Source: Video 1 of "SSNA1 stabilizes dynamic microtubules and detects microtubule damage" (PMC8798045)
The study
The authors mix purified proteins on a coverslip, with no cells present, and use TIRF microscopy to ask what human SSNA1, a small coiled-coil protein that self-assembles into fibrils, does to microtubule ends and lattices.

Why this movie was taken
It belongs to the experiments comparing microtubule dynamics with and without SSNA1. Short stabilized microtubule pieces (GMPCPP seeds, red) are fixed to the surface and act as templates; dynamic extensions (magenta) can grow from them using 9 µM Alexa-647-labelled bovine brain tubulin with GTP at 35°C. Left panel: tubulin alone (Control). Right panel: same tubulin plus 5 µM human SSNA1. SSNA1 itself has no colour in this movie; the methods describe unlabelled SSNA1 for the dynamics assays. The panels are separate fields of view. The clock is min:s, running from 00:00 to 30:00; the methods give one frame every 5 s. Scale bar 10 µm.

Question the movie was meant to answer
Does adding SSNA1 change how microtubule extensions behave over time, and if so, how?

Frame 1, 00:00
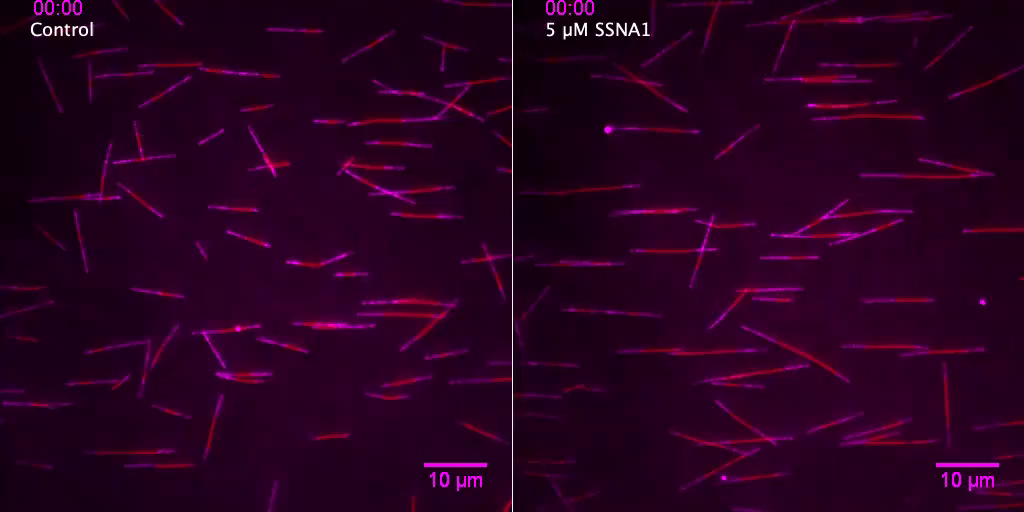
This is a cell-free system in which αβ-tubulin assembles onto short microtubule seeds fixed to glass. GMPCPP, a slowly hydrolysed GTP analogue, keeps the seeds from depolymerising, so they act as permanent templates. Free GTP-tubulin adds to both seed ends, usually faster at the plus end, and hydrolyses its GTP after incorporation. In such assays a GTP-tubulin cap protects the strained GDP lattice behind it. Loss of the cap causes catastrophe and rapid shrinkage, often back to the seed, from which growth restarts. The experiment asks whether SSNA1, a fibril-forming coiled-coil protein, alters this cycle through growth rate, catastrophe, shrinkage or rescue. SSNA1 is unlabelled, so its binding can only be inferred from tubulin behaviour.

Assembly is already under way in both conditions: many seeds carry labelled-tubulin extensions a few micrometres long, often at both ends and unequal in length. The longer one is probably the plus end, though nothing here marks polarity. Tubulin at this concentration therefore elongates seeds with or without SSNA1, and 00:00 is not the start of polymerisation. The two populations look broadly similar, but a single frame cannot show which ends are growing, paused or shrinking, so any effect on dynamics remains open.

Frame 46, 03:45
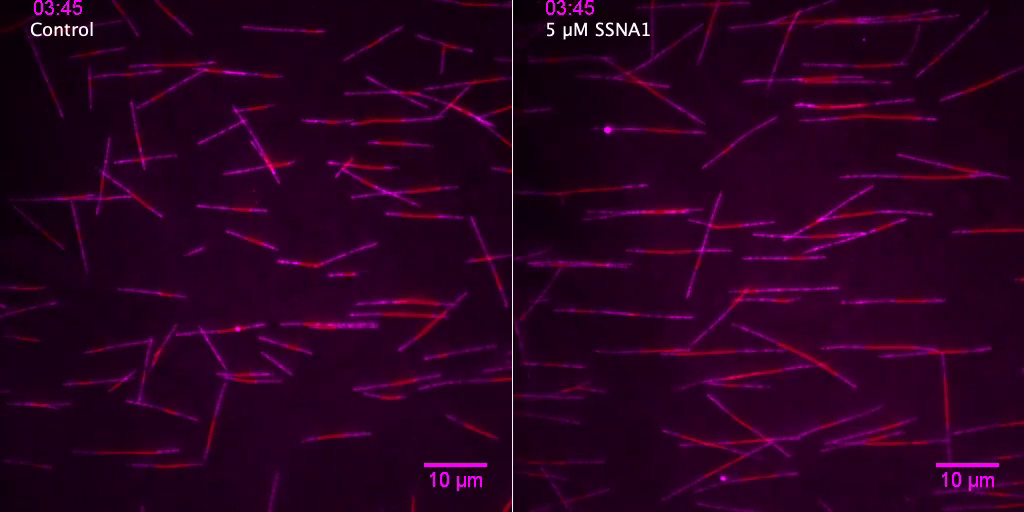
Tubulin addition outpaces loss in both conditions, so most extensions lengthen, but control ends are already switching individually between growth and shrinkage. In the control, one extension in a pair of overlapping microtubules grows until at least 02:30, then loses about 4 µm by 03:10 before starting to regrow. Another shortens within the first 40 s and then recovers, and an extension on a short seed shrinks only after 03:10. Neighbours keep elongating meanwhile, which fits catastrophe as a local, random loss of each end's GTP cap rather than a fall in free tubulin.

With SSNA1, extensions lengthen at both seed ends, many by roughly 1–5 µm, and none shows a comparably clear collapse. SSNA1 therefore permits elongation. It may be protecting the lattice or end against catastrophe, but the interval is short, brief losses could be missed, and individual growth varies too much to rank rates by eye.

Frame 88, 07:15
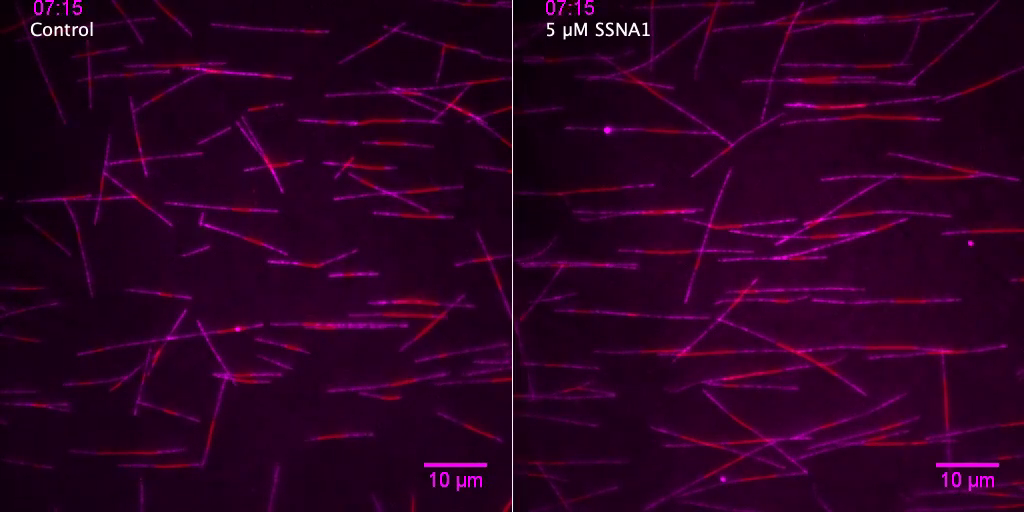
Control ends now show more of the full instability cycle, with catastrophes striking different microtubules at different times. The clearest is the long extension of the bent microtubule: it elongates to about 13 µm by 06:10, loses roughly 7 µm in the next 25 s (about 17 µm/min), then regains about 1 µm by 07:15. Shrinkage stops about 6 µm from the seed and growth restarts there, so this is a rescue on the lattice without SSNA1. Other extensions shorten near 04:20 and around 06:00, while one neighbour gains about 5 µm over the interval, so free tubulin is still ample.

With SSNA1, most extensions that can be followed keep lengthening at both seed ends, commonly by 2–3 µm and in places more, so polymer accumulates and microtubules increasingly cross. I see no collapse as clear as the control's. That strengthens the case that SSNA1 suppresses catastrophe or limits shrinkage, probably by stabilising lattice or end, though crowding could hide small losses. Ends that are growing advance at much the same speed in both conditions, so nothing here suggests faster growth.

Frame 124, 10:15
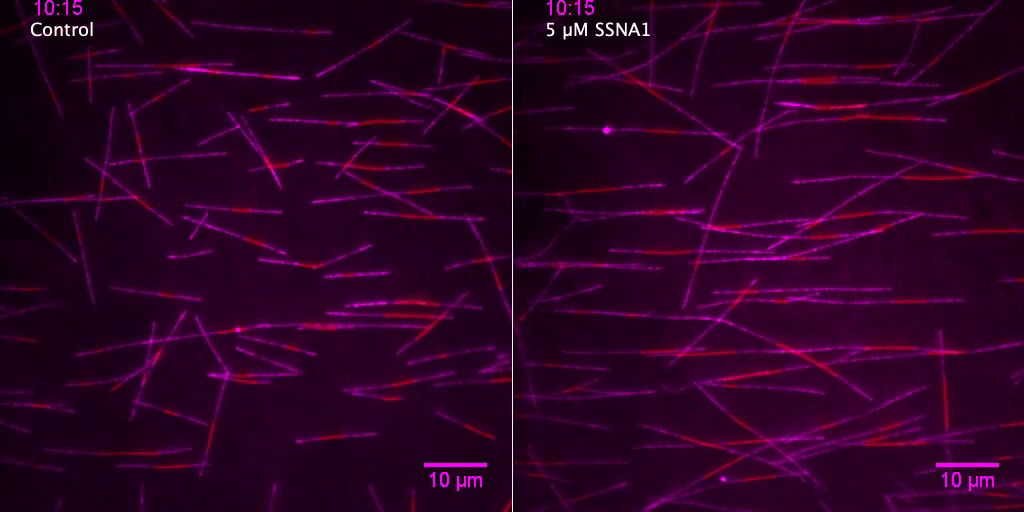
Catastrophe in the control again strikes single ends while neighbouring ends keep adding tubulin. One seed-borne extension stays long until about 09:45, then loses roughly 4 µm by 10:15; another shortens by a similar amount between about 07:45 and 08:15 and has partly regrown. Meanwhile a short oblique microtubule steadily adds about 4 µm at one end, and the bent microtubule continues its recovery by about 2 µm. Loss within 30 s and regain over minutes is the signature expected when an exposed GDP lattice falls apart faster than GTP-tubulin can rebuild it.

With SSNA1, traceable ends mostly extend or barely change, several by 3–5 µm, but catastrophe is not abolished. One long oblique extension sheds about 2.5 µm within 5–10 s near 08:20, stops at once, and regrows to its old length about a minute later. That is a catastrophe followed by a quick rescue far from the seed, and it is small beside the control's losses. Because the fastest gains overlap with the control's, the growing polymer array is better explained by fewer and shorter losses than by faster assembly. SSNA1 probably stabilises the lattice or end, in a way that makes collapse rare and cuts it short when it begins.

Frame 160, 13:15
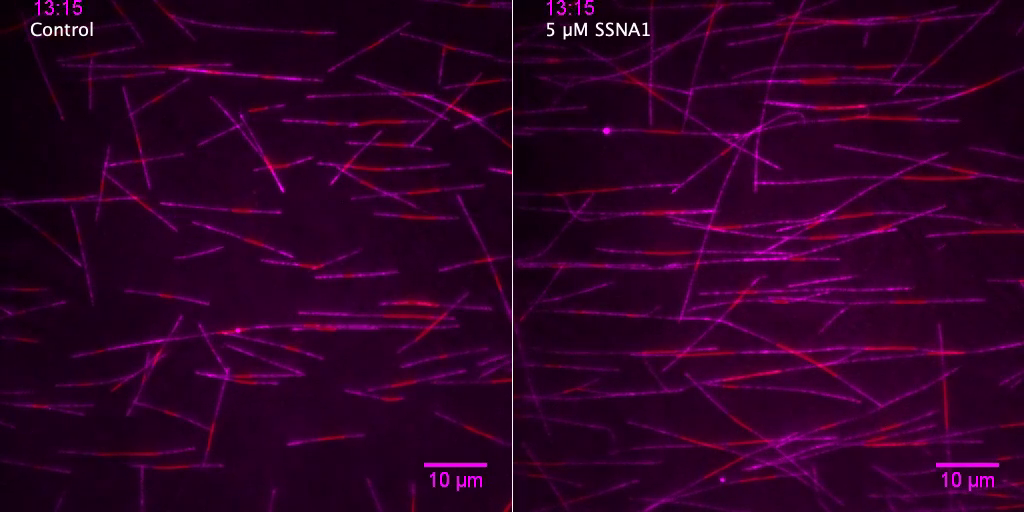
Control ends keep paying back their gains in sudden catastrophes. One extension in a group of nearly parallel microtubules grows until 12:45, then loses about 5 µm by 13:15, yet about 7 µm of it remains beyond the seed and it stops there. Another nearly parallel extension meanwhile ends the interval about 5 µm longer. An oblique extension likewise grows by about 3 µm until 12:45 and loses more than 4 µm in the next 30 s, and another drops about 6 µm between 10:45 and 11:15. Growth and collapse in the same field again point to loss of individual GTP caps, not tubulin depletion.

With SSNA1, several ends add about 5–7 µm, and I see no comparable loss. The longest uninterrupted runs strengthen the case for suppressed catastrophe. Some short microtubules without visible seeds also appear from about 10:45. At least two are already 4–6 µm long when first seen, within 5–10 s, far too fast for growth in place, so they formed elsewhere and settled on the surface. From about 12:00 one growing tip also bends round into a small hook of a micrometre or two. An ordinary microtubule should resist such a bend, so its end may be an incomplete lattice, though it lies against a neighbour that could be deflecting it.

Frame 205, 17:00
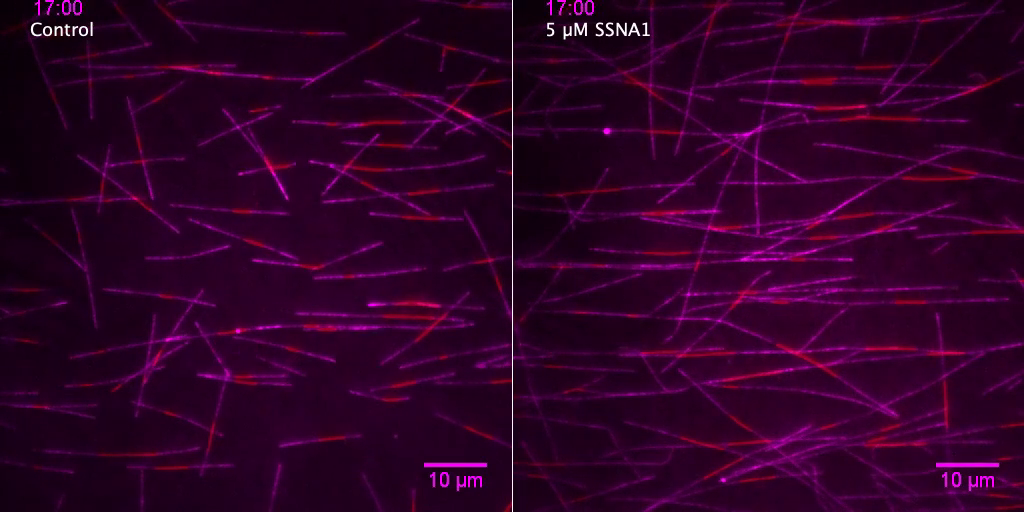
Control ends stay in dynamic instability, so long growth runs still end in abrupt loss. The steep, oblique extension adds about 3 µm until 16:20, then sheds about 6 µm by 17:00. That is a loss rate of at least 9 µm/min, several times its growth rate, as expected once the GTP cap fails and protofilaments peel apart. Nearby ends keep elongating, one by about 6 µm and others by about 4 µm, so tubulin is not limiting.

With SSNA1, ends add mostly 3–7 µm, and I see no comparable collapse in those I can follow. The best gains, near 1.8 µm/min, roughly match the control's, so SSNA1 still appears to prolong growth rather than speed it up. From about 15:00, however, fewer ends are extending, although those that do keep a normal speed. One fast-growing tip stops dead at about 17:00 where it meets a crossing microtubule. Ends dropping out one by one point to local stalling, at obstacles or at stabilised tips, rather than to a general shortage of tubulin, which should slow every end together. A few more ends, including free ones, now curve into hooks, which suggests that the lattice laid down there differs from a normal stiff tube. Crossings could still hide brief losses.

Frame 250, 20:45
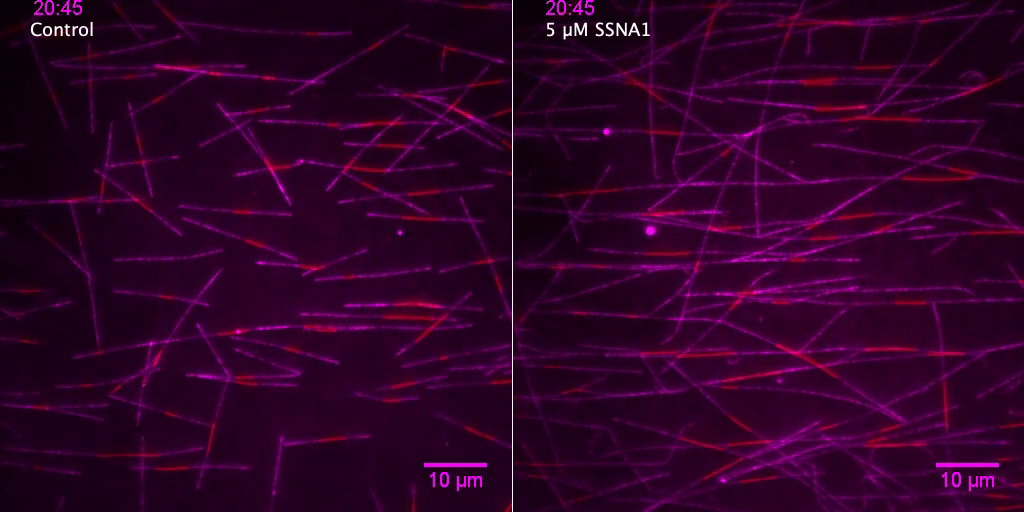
Control ends remain in dynamic instability, so steady assembly is still interrupted by abrupt losses. The extension reaching away from the shallow V-shaped pair grows by about 3 µm up to about 20:05, then loses at least 5.5 µm by 20:20. That is more than 20 µm/min, yet it stops about 9 µm from the seed, another rescue on the lattice with tubulin alone. Another end loses about 4 µm between 18:50 and 19:30. Meanwhile two nearby extensions lengthen almost continuously by about 4–5 µm, at roughly 1.2–1.4 µm/min, so these losses again look like failures of individual GTP caps.

With SSNA1, I can follow no comparable collapse, but most traceable ends now gain only about 1–3 µm, less than the best control ends. The number of extending ends keeps falling, whereas those still growing manage about 1 µm/min, close to the control. SSNA1 may therefore be arresting ends individually as well as preventing their loss, as a lattice or end stabiliser could. The tubulin haze between the microtubules shows no drop, which gives no sign of depletion, though glow from the dense polymer could mask a small one. Several thin microtubules curve tightly; SSNA1 might promote this, but loose ends or contact with neighbours could also explain it.

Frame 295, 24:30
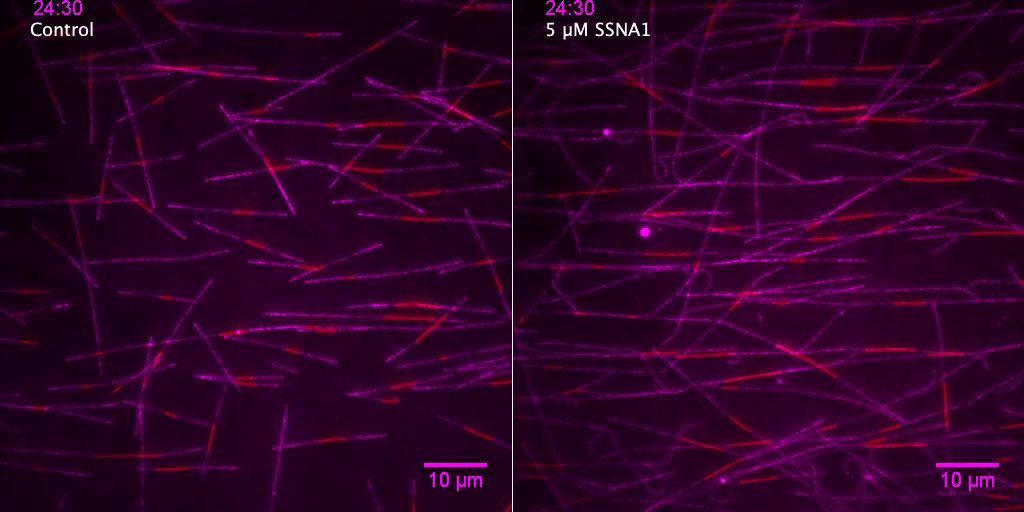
Tubulin alone stays fully dynamic, while with SSNA1 net assembly has nearly stalled and more ends are bending. In the control, one oblique extension loses about 6–7 µm between 23:15 and 23:50. Its neighbour, after lengthening, sheds roughly 7 µm by 24:30. Meanwhile, an extension in the nearly parallel group adds about 6 µm (1.6 µm/min), so each catastrophe remains a local failure of the GTP cap.

With SSNA1, many straight ends I can follow gain only about 1 µm or do not move, and I see no clear collapse. A stalled end that does not shrink suggests that SSNA1 stabilises the lattice or end while arresting tubulin addition, although tubulin depletion could contribute.

Hooks and loops a few micrometres across multiply, and they form by growth: from about 21:15 the tip of one long straight extension turns back on itself and closes into a loop by 24:30, while another curved end adds several micrometres along an arc. Curved ends are therefore still adding tubulin when many straight ends are not. Normal microtubules are too stiff to bend this tightly without force, so contact with neighbours alone now seems less likely. SSNA1 may be favouring incomplete or uneven lattices, but protofilaments are unresolved here.

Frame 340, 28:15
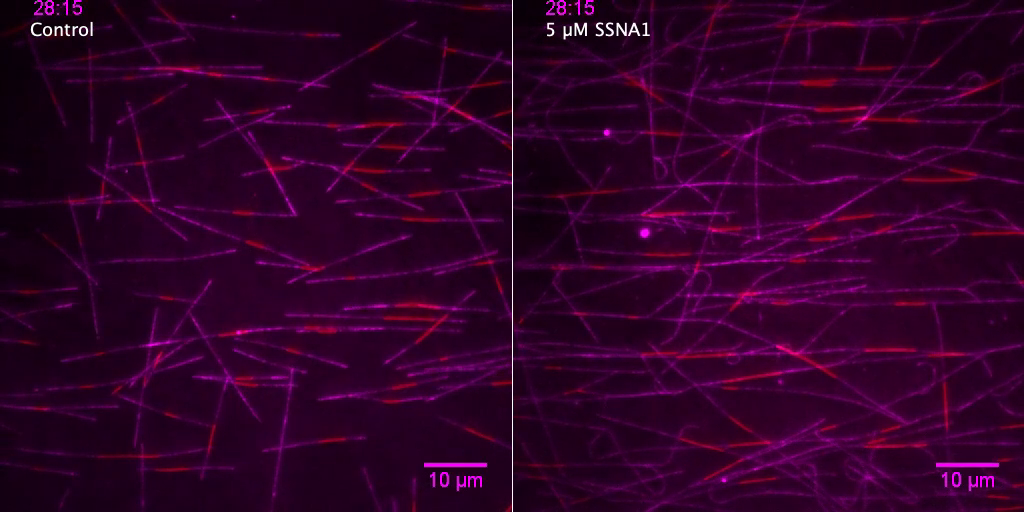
Control ends are still dynamically unstable near the end of the recording, whereas many SSNA1 ends are now effectively paused. In the nearly parallel control group, one extension gains about 2–3 µm by 27:40, then loses roughly 6 µm by 28:15. Another stays long until 26:20 and sheds a similar length over about the next minute. An oblique extension meanwhile grows steadily by about 5 µm (1.3 µm/min), so tubulin alone still supports both assembly and catastrophe.

With SSNA1, several straight tips hold the same position throughout, neither adding nor losing resolvable tubulin, while one gains about 3 µm. Lower free tubulin alone should make catastrophe more likely, so stalling without collapse favours SSNA1 stabilising the lattice or end while slowing addition. Partial depletion could still contribute. Existing loops persist and a few hooks extend, so these curved polymers are also stable. They may be incomplete lattices or tapered ends held by SSNA1, but neither protofilaments nor SSNA1 can be seen.

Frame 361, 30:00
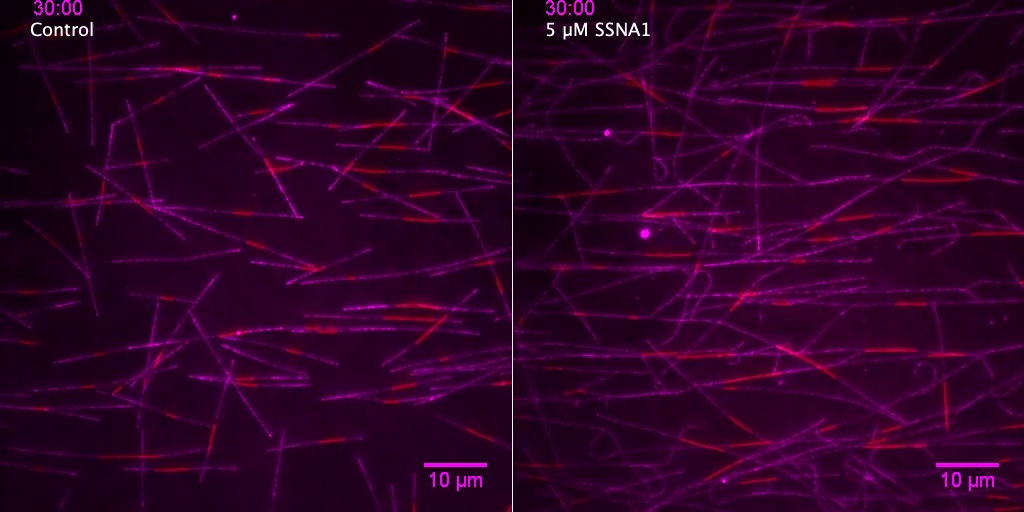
Tubulin alone ends the recording still in dynamic instability, while with SSNA1 the polymer is long-lived and nearly static. In the control, the extension reaching away from the V-shaped pair loses about 7 µm between 28:50 and 29:20, then stops 9 µm from the seed and begins to regrow. Its earlier collapses also stopped on the lattice, and so did those of several other extensions, so rescue is common here without SSNA1. A steep microtubule sheds several micrometres around 28:50, while a long oblique extension adds about 3 µm (1.7 µm/min). Control growth is therefore as vigorous as it was midway through the movie.

With SSNA1, most straight ends I can follow barely move, a few gain 1–2 µm, and none clearly collapses. The end that had been held at a crossing microtubule since about 17:00 appears to pass it after 28:15 and adds about 2–3 µm. A paused end had thus kept its length for some 11 minutes and could still grow, unless this brighter segment belongs to a second microtubule. Either way, usable tubulin probably remains. Hooks and loops persist. Over the 30 minutes, SSNA1 best fits a stabiliser that makes catastrophe rare and cuts shrinkage short, allowing polymer to build up, while arresting many ends late. How much tubulin depletion contributes, and where SSNA1 binds, cannot be told without measuring free tubulin and labelling SSNA1.

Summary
Free GTP-tubulin adds to both ends of GMPCPP seeds, and each end grows until its protective GTP cap is lost. With tubulin alone, ends cycle through dynamic instability throughout: growth at about 1–2 µm/min is interrupted by catastrophes that remove several micrometres within about 30 s (for example by 06:35, 13:15, 17:00, 24:30 and 29:20), at roughly 10–20 µm/min or more. Neighbours keep growing meanwhile, so the losses are local to single ends. Many collapses stop partway along the lattice, so rescue is common even without SSNA1; one extension collapsed five times by about 2–7 µm, stopping 6–9 µm from its seed each time.

With SSNA1, extensions start out similar at 00:00 and grow at about the control's speed, but almost never lose length. Total visible polymer roughly triples in 20 minutes, against a doubling in the control, and by 17:00 forms a dense, crossing array. From about 15:00 ends stop extending one after another, and by 28:15–30:00 many straight tips hold position, neither growing nor shrinking. Hooks appear from about 12:00 and grow into loops after about 21:15. The system thus shifts from continual turnover to long-lived, nearly static polymer, probably because SSNA1 stabilises the lattice or end.

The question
Yes: SSNA1 changes microtubule dynamics, and the movie shows this clearly at the level of behaviour. Counting losses of 4 µm or more within 40 s gives well over a hundred in the control and no genuine one with SSNA1. The clearest SSNA1 catastrophe I found, near 08:20, removed only about 2.5 µm and was rescued at once. SSNA1 therefore most likely makes catastrophe rare and also cuts shrinkage short. Growing ends advance at about 1.2 µm/min in both conditions for the first 15 minutes, so an early effect on growth rate is not evident; the late change is that most ends stop.

The mechanism is answered only partly. Crossings can hide short losses, each condition is one field, and SSNA1 is unseen here. In another movie from the study, labelled SSNA1 builds up slowly on the dynamic extensions, far more than on the seeds, and is strongest on curved stretches, which fits a stabiliser that loads over many minutes. Tubulin depletion looks a weak explanation for the stall. The polymer in view would use well under 1% of the tubulin above it, if the chamber is about 0.1 mm deep; the tubulin haze does not fall; and ends stop singly. Polymer formed in solution could still take up more.

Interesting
Microtubule ends curl into hooks and loops only with SSNA1, from about 12:00 and clearly by 24:30, and they curl as they grow. Intact microtubules resist such bending, so these may be incomplete lattices or sheets held together by SSNA1. I am confident of the curling but not its cause. Cryo-electron tomography of curled ends would test it.

Straight tips stall without shrinking (28:15–30:00). One seems to stop at a crossing microtubule at 17:00 and to extend again after 28:15, so a paused end may stay competent to grow. SSNA1 accumulating at ends or along the lattice may uncouple pausing from catastrophe, and crowding may help to stop ends. I am moderately sure of the pause, less of the cause. Washing in fresh tubulin with SSNA1 would test depletion; washing out tubulin while keeping SSNA1 would show whether the old lattice resists disassembly.

Microtubules without visible seeds appear with SSNA1 from about 10:45, at least two already 4–6 µm long on arrival, so they landed rather than nucleated there. A few short seedless microtubules occur in the control too. Other work credits SSNA1 with promoting nucleation [PMC12350680], but here it may only let polymers formed in solution survive. My confidence in nucleation is low. Seed-free assays across SSNA1 concentrations, with matched tubulin-only controls, would separate these.

